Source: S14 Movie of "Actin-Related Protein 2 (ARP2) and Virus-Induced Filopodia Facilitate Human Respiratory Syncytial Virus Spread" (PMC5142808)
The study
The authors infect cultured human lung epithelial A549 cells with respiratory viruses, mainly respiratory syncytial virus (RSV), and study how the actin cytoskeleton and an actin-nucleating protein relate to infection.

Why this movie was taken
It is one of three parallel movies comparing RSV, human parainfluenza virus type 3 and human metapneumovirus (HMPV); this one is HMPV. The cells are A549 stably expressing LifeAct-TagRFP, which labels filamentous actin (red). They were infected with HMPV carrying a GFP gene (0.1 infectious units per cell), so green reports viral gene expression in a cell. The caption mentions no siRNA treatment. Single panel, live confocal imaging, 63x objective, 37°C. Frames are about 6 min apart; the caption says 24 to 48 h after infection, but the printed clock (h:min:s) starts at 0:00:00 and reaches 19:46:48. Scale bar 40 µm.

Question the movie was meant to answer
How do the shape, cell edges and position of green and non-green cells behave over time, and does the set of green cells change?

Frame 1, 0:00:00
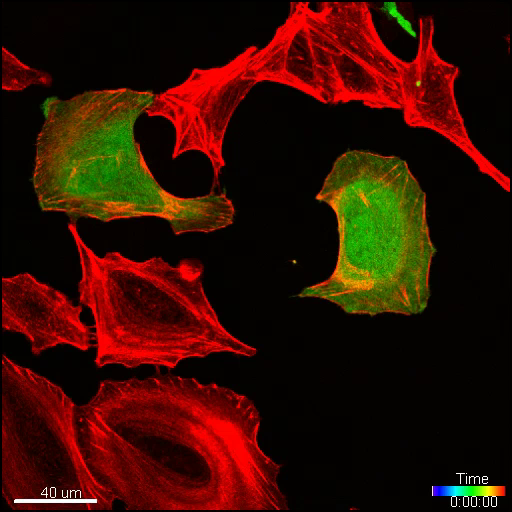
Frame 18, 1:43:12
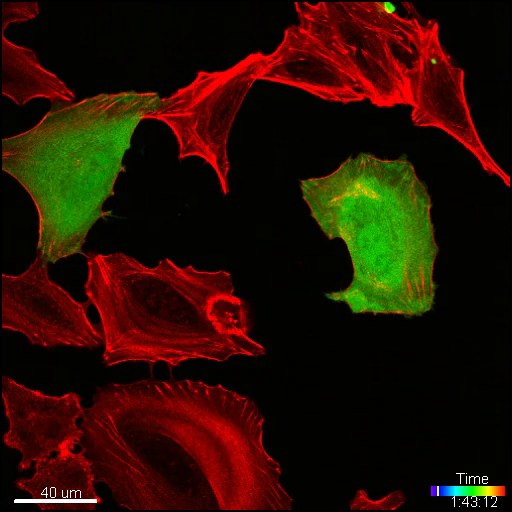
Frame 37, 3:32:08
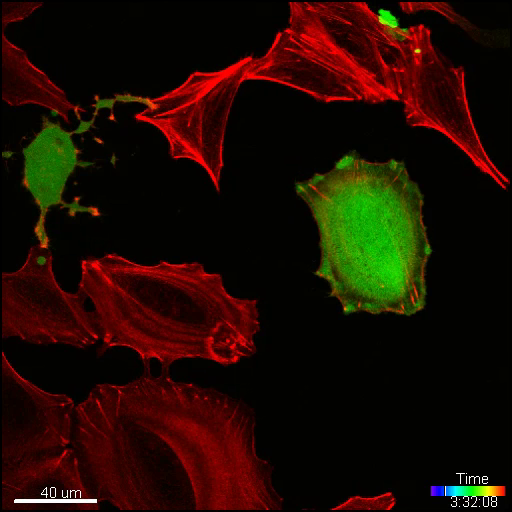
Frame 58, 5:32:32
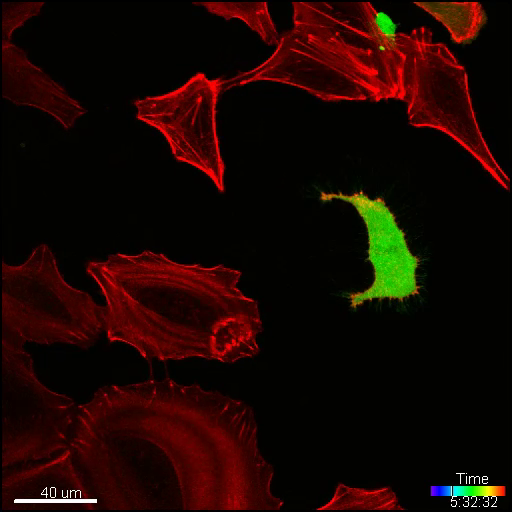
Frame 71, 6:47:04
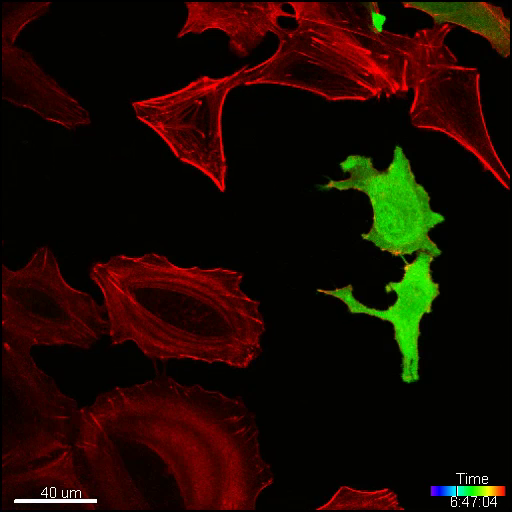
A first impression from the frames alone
HMPV-expressing cell separates its chromosomes, forms no furrow, loses LifeAct rim before GFP and swells into a dim ghost. Frames: the cell contracts quickly with beaded arms held at old contacts. A GFP-poor bar is replaced by two GFP-poor masses (notes, 3:09-3:32) and no constriction appears. By 4:00 the body and one arm are wider, evenly dim in GFP and without a LifeAct rim; by 4:35 they are gone. Knowledge: cytokinesis and mitotic stiffness need a contractile actomyosin cortex, and soluble GFP leaves when the membrane leaks. Inference: the cortex failed at anaphase and lysis followed, so mitosis may be a vulnerable point for some infected cells. This is one cell; phototoxicity or a spontaneous mitotic fault would look alike.

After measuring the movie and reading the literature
Infected cell swells and bursts during division
In 1 of 2 filmed divisions of green metapneumovirus-expressing lung cells, the chromosomes appeared to separate but the cell never pinched in two, swelled for about 35 minutes and then burst; whether the virus was responsible is untested.

The event is real, in one cell. Its cause is untested: there is no chromatin marker, impermeant dye, myosin reporter or matched mock for this movie.

A flat GFP-positive cell contracts within about 20 minutes, leaving beaded arms on its old contacts. For three frames a thin GFP-poor bar lies across its middle. One frame later two GFP-poor patches sit on either side, 39 and then 49 pixels apart, along an axis nearly perpendicular to the bar. This is how a metaphase plate and anaphase look as shadows in soluble GFP. The second green cell, two hours later, shows the same shadows, then a furrow within about one frame and two daughters. The first cell forms no waist.

Swelling follows. The outline grows as GFP dims, and in frames 36-42 the dimming matches dilution into a volume growing as area to the power 1.5, within about 7%. Round GFP vesicles grow and the arms re-inflate. The LifeAct edge is present when enlargement is first measurable (ratio 1.36 and 1.71 at frames 37-38) and lost by frame 40 (0.72). GFP then leaves the body abruptly at frames 44-46. The reader is therefore right that there is no furrow and that the rim goes before GFP. The causal order is not supported: enlargement comes first, so rim loss may be a consequence. Some numbers are less tidy: GFP falls slightly before the area grows, the rim ratio dips to 1.14 at frame 36, red dims less than GFP after frame 39, and volume is inferred from one slice.

Does the virus do it? One of two HMPV-GFP divisions failed; two of two HPIV3-GFP divisions and five of five GFP-negative divisions followed here, in HPIV3 and in mock completed. One of four against none of five is no evidence. An RSV-GFP cell swells and bursts without visible division, and a GFP-negative cell in an RSV movie collapses suddenly, so neither swelling lysis nor collapse is special to HMPV mitosis.

The source paper uses the movie only for HMPV's minimal motility and spread; Fig 10, the one HMPV figure, shows fixed cells. Non-apoptotic mitotic death after virus exposure and swelling before membrane permeabilization are known. What is left is one time-resolved example in an HMPV-GFP cell: clear, but of modest interest without chromatin, an impermeant dye and many matched mock divisions.

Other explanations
Mechanism: (1) primary cortical or furrow failure at anaphase, swelling as consequence, about 0.2: the rim is still visible in the first swelling frames, but LifeAct cannot show contractility and the ratio dips at frame 36. (2) GFP-poor masses are not chromosomes, about 0.1: geometry and cell 2 argue against it. (3) Focus or bleaching, about 0.02: steady neighbours and cell 2.
Cause (separate question, untested): light damage or a spontaneous mitotic accident about 0.65; light disturbs mitosis (PMC10620154, abstract only), and a GFP-negative S12 cell contracts suddenly and leaves a spiky actin remnant. HMPV as a contributor about 0.3: 1 of 2 HMPV divisions failed, but cell 2 divided in the same field and under the same light.

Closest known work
Nearest opened: PMC3154265 (passages). AAV-infected p53-deficient U2OS cells die in mitosis, non-apoptotically, by mechanical collapse. Same: virus-exposed cells die without dividing. Differs: mitotic block of about 12.5 h, multipolar spindles, UV-inactivated DNA virus; here anaphase comes about 30 min after contraction and swelling is resolved. PMC10657445 (passages): swelling activates NINJ1 and membrane permeabilization in regulated necrosis; same swelling-then-release order, no virus or mitosis. PMC3720895 (passages): small leak, water uptake, swelling, rupture; same physics, electrical trigger. Not opened, abstracts only: PMC10620154 (light and mitotic defects), PMC7552060 (lytic death of RSV-infected macrophages). What is left as new: one time-resolved example of swelling lysis at apparent anaphase in an HMPV-GFP cell. Nothing on HMPV and mitotic death was found in title/abstract searches, which is weak evidence of absence.

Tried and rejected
Focus drift, gain steps, bleaching (cell 2 steady). Random GFP dips (none below 0.90 at frames 39-40; the detector finds cell 2's plate, but is noisy on flat cells, frames 55-57, so it was used only on rounded bodies). Leak as the main cause of early dimming (dilution fits to frame 42; not excluded as a minor part). Re-spreading after failed cytokinesis (the cell vanishes). A general division defect of virus-expressing cells (3 of 4 GFP-positive divisions complete). A failure rate (n = 2 HMPV divisions).

